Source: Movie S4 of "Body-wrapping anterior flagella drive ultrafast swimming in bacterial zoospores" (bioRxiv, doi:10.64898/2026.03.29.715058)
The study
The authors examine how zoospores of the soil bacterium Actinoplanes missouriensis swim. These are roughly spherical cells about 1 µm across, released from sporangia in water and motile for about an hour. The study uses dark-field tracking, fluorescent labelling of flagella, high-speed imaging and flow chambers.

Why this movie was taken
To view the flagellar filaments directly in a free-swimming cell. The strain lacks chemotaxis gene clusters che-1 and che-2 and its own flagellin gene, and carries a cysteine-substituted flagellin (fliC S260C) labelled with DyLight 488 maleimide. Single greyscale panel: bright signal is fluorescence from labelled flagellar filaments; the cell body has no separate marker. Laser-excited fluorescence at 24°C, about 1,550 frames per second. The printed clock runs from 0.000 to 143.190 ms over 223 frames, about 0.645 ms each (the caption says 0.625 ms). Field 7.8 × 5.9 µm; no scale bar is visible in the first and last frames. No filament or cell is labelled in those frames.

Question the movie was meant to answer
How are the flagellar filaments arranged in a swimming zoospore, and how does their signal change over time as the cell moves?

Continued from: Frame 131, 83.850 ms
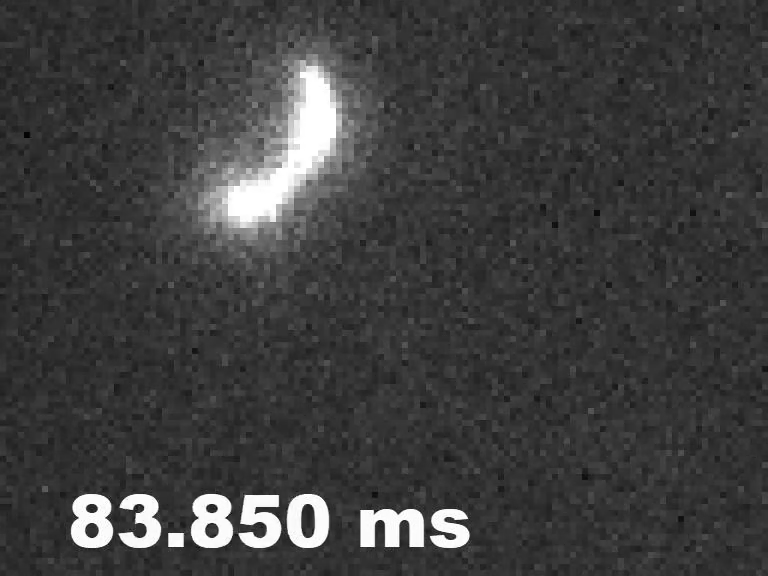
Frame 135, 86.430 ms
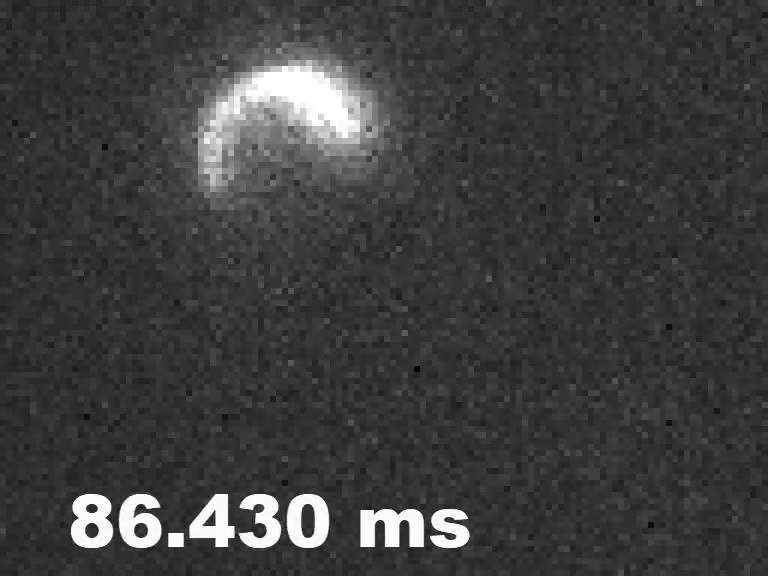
The zoospore flips its curved flagellar array again, this time slowly enough to follow the middle across. The crescent breaks at its kink by 84.5 ms into a thick leading streak and a compact trailing spot joined by haze. The trailing spot then dims while the leading streak widens into a cap. By 86.4 ms an arc about 2.4 µm long bulges to the opposite side of the path, around a body-sized hollow, and still faces partly ahead.

The middle crosses roughly 1 µm while the trailing end shifts only about 0.3 µm, so the array probably turns about a line passing near its ends and roughly along the path. This explains the bright ends as places where filaments point along the line of sight, and weakens the kink as evidence for two separate filaments. A rotating helical bundle would also flip this way.

Paired limbs and arc return about 8.4 ms after their last showing, and the leading part outlasts the trailing one just as it did at 76-77 ms. The flip therefore repeats its order as well as its timing, which needs no change of axis between cycles.

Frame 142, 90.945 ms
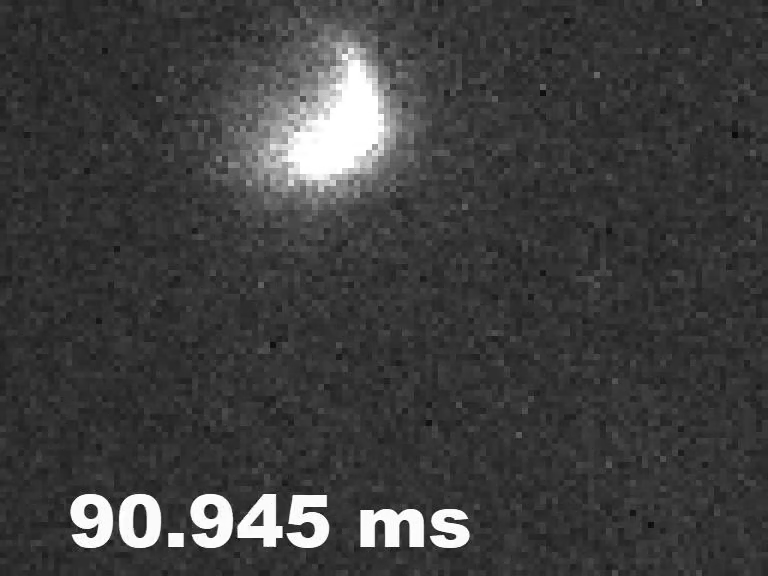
The zoospore carries its flagellar array through another half-turn, from an arc bulging ahead and to one side of the path to a crescent bulging to the other side in about 4.5 ms. The arc first flattens as its trailing limb shortens and brightens, then its middle dims by 87.7 ms, leaving two bright limbs. This is the foreshortening expected if curved filaments tilt with their middle leaving focus first. By 89.0 ms the trailing limb is only haze, while the leading end is a dense core under 1 µm long. From 90.3 ms that core opens into a crescent about 1.5 µm from tip to tip.

Paired limbs and crescent both return about 8.4 ms after their last showing, again with the leading end outlasting the trailing one, so the motion repeats in detail near 120 times per second. However, the trailing end does not stay visible through the flip, so my axis through both ends was too simple; an axis tilted out of the image plane, with the two ends at different depths, fits better. The leading core may be filaments overlapping along the line of sight, or near a shared base. The leading edge again barely advances within this half-turn, but matching views still step forward by about 0.7 µm per cycle, so the cell has not slowed.

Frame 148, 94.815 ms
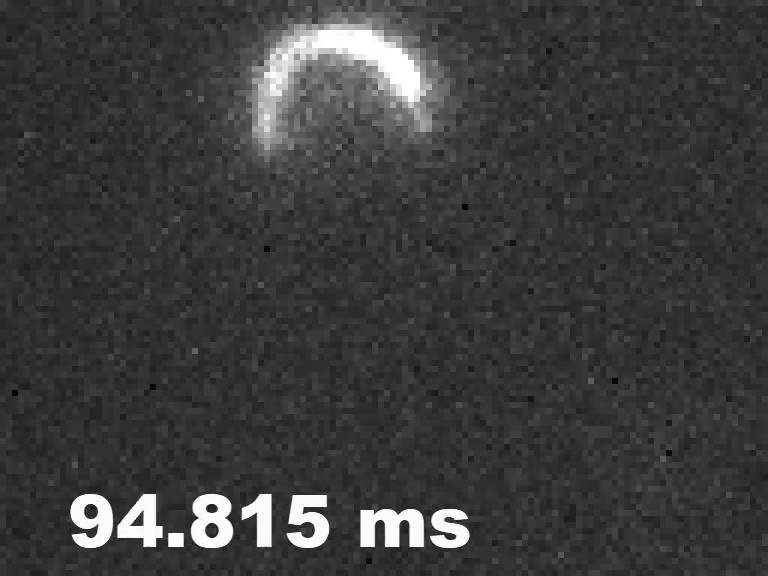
The zoospore flips its curved flagellar array across the body again, passing through the same stages as one cycle earlier. The crescent narrows at its kink by 92.2 ms, then splits into a thick leading streak and a compact trailing spot. By 94.8 ms it is a sharp arc nearly 3 µm long, bulging the other way around a body-sized hollow. Kink, split and arc each return about 8.4 ms after their last showing, so the rate near 120 per second is holding.

The trailing spot now stays visible as the tip of a limb that fills in ahead of it, while the haze in the hollow thins. The two separate parts are therefore probably one continuous curve, with its middle briefly out of focus, which further weakens the idea of two filaments meeting at the kink. The arc's slender, unforked outline fits a single filament or several closely aligned ones, and its brighter leading half may hold more overlap or better focus. The trailing end shifts only about 0.3 µm while the leading part swings widely, so the turning axis probably passes nearer the trailing end.

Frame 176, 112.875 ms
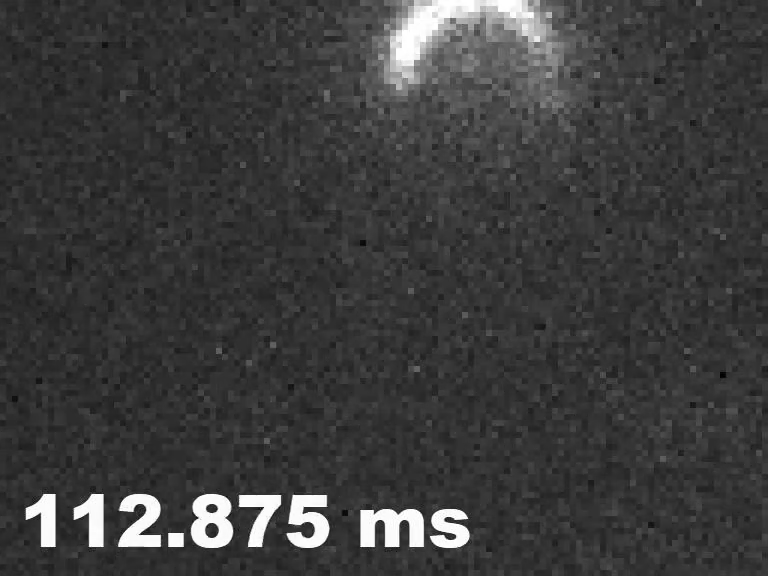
The zoospore takes its curved flagellar array through two more cycles and returns each time to almost the same arc, as expected of stiff filaments held in a stable arrangement. The arc is sharp at 94.8, 103.8 and 112.9 ms, about 1.6 µm from tip to tip each time. Between arcs the array contracts to a dense core or cup (98.0, 107.1 ms), then reverses its bulge (100.6 ms). The recurrence is now about 8.9 ms, roughly 110 per second and about 5% slower than before.

The reversed view is a clear bent streak at 100.6 ms but a small core under broad haze at 109.7 ms, and the arc's brighter half changes sides, consistent with a wobbling axis or a frame or two of phase slip.

Comparing matching arcs removes the rotational masking: the cell advances about 1.4 µm in 18 ms, roughly 80 µm/s, on much the same heading as before. The arcs bulge ahead or to the side of that heading and never backward, so the filaments seem to stay around the front half of the body.

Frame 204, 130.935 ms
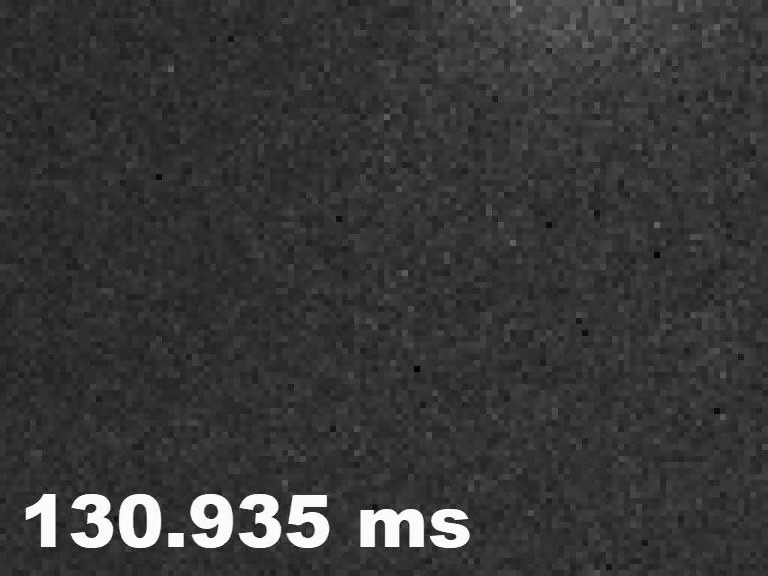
The zoospore swims out of the field and probably also away from the focal plane, while its flagellar array still appears to turn. The dense core at 116.1 ms returns, dimmer and cut by the field edge, at 125.1 ms; the haze-wrapped core of 118.7 ms returns as haze alone at 127.7 ms. These 9 ms spacings are compatible with 110-120 recurrences per second, but are too sparse and blurred to refine it. The displacement between matching views, roughly 0.8 µm in 9 ms, suggests the cell keeps its earlier pace of 80-90 µm/s.

The reversed view has weakened over successive cycles, from a clear streak at 100.6 ms to small cores and now to haze. I earlier credited such changes to wobble or phase slip; a steady change in depth now seems a likely contributor. Filament loss is not needed to explain it, though bleaching may add to the dimming. By 130.9 ms only a faint haze remains at the edge, so filament arrangement can no longer be read.

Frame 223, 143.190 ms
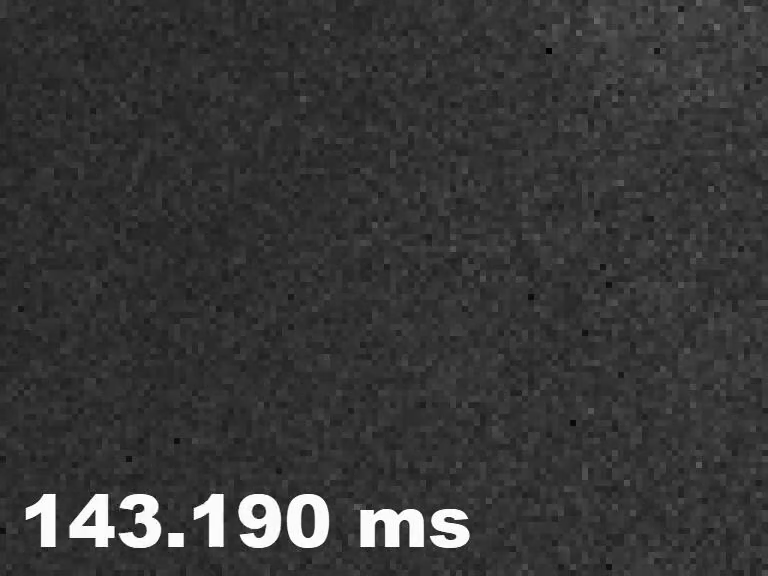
The zoospore keeps moving away beyond the field edge, probably still turning its flagella, but only out-of-focus light from its filaments now reaches the field. The haze drifts along the edge by very roughly 0.8 µm in 12 ms, compatible with the earlier pace, although an edge-clipped blur gives a poor speed. It brightens modestly at 134.8 ms, about 9-10 ms after the last dense core, as another pass of the array could produce, then fades. No clear brightening follows near 143 ms, so this adds little to the rate.

Nothing here suggests that the motors stopped or the filaments detached; departure, defocus and perhaps bleaching explain the loss of signal. The better-resolved cycles remain the evidence for a curved array close to the presumed body, recurring 110-120 times per second. Filament number, attachment site, and whether body or filaments make that turn stay unresolved without a body marker.

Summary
The zoospore swims by turning labelled, curved flagella, presumably driven by motors at their base. Defocused flagella cross the field at first, fading and brightening about every 8 ms (0-34 ms), then show limbs, arcs and a broken ring as the cell turns. At 45-47 ms several arms spread at once before lining up as a crescent (49 ms). A second labelled source, probably another zoospore, enters from about 43-49 ms and repeats similar views, while the first leaves between 69 and 79 ms. From 52 to 95 ms, the flagella cycle through a compact core, an arc, paired limbs and an arc bulging to the other side of the path. Matching views return after 8-9 ms in both cells, about 110-120 times per second, slowing by about 5% late in the second cell. The arc reverses in roughly half that time, and its bulge alternates to either side of the heading without facing backward, so the array probably turns about an axis near the swimming path. Similar views persist to about 116 ms while the cell advances at 80-90 µm/s, part of which could be drift. It then leaves the field and probably the focal plane, leaving haze by 130.9 ms. Nothing indicates a motor stop or filament loss.

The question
The movie answers this partly. The flagella form a compact, curved array, seen as an arc roughly 2.4-3 µm long around a dark, body-sized hollow (49.0, 66.4, 86.4, 94.8 ms). Its clear crescents bulge ahead or sideways relative to travel, and its dense cores sit toward the leading end (81.3, 89.0 ms), so the flagella probably lie around the front half of the body. Two companion recordings support this: where the body is visible, similar crescents hug its rim and streaks cross its face, and in dual-channel tracking the flagellar signal lies ahead of the body in most moving cells, with or without the che clusters. Branched, forked, looped and banded views (45.8-47.1, 54.8-56.1, 64.5 ms) favour several filaments, while the slender arcs show that they can line up as one tight bundle. Over time, the signal alternates between core with haze (69.0 ms), open arc and reversed arc, which rotation through focus explains better than repeated bundling and unbundling. Filament number, attachment site and how the turn is shared between body and filaments remain unresolved here.

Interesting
1. Both cells show a curved array around a body-sized gap, toward the front. Probably the bundle wraps the front of the body and moves the cell like a screw. *Pseudomonas putida* also wraps its bundle around the body, but as a slow swimming phase (PMC5711944), whereas this cell keeps the arrangement at 80-90 µm/s. Confidence is moderate to high for curvature around the front, lower for full wrapping. High-speed imaging of body and filaments together in bulk fluid, plus electron microscopy of attachment sites, would test it.

2. At 80-90 µm/s and 110-120 recurrences per second, the cell advances about 0.7 µm per cycle, over half its diameter. If drift is small, propulsion per turn is unusually effective. The cycle gives the array's rate as seen from outside, so if the body counter-rotates the motors turn faster. Confidence is moderate to high for the rate, low for the interpretation. Tracer beads would measure drift, and a body mark would reveal counter-rotation.

3. Between about 72 and 95 ms, flips keep the same order in each cycle: the trailing end blurs first and the leading end persists as a core. An array lying obliquely to the path and turning steadily about it could do this, sweeping thrust around the axis and averaging it into a nearly straight course. Small late differences may reflect wobble or changing depth. Confidence is low to moderate. Three-dimensional tracking, compared between cells with different filament numbers or positions, would test it.

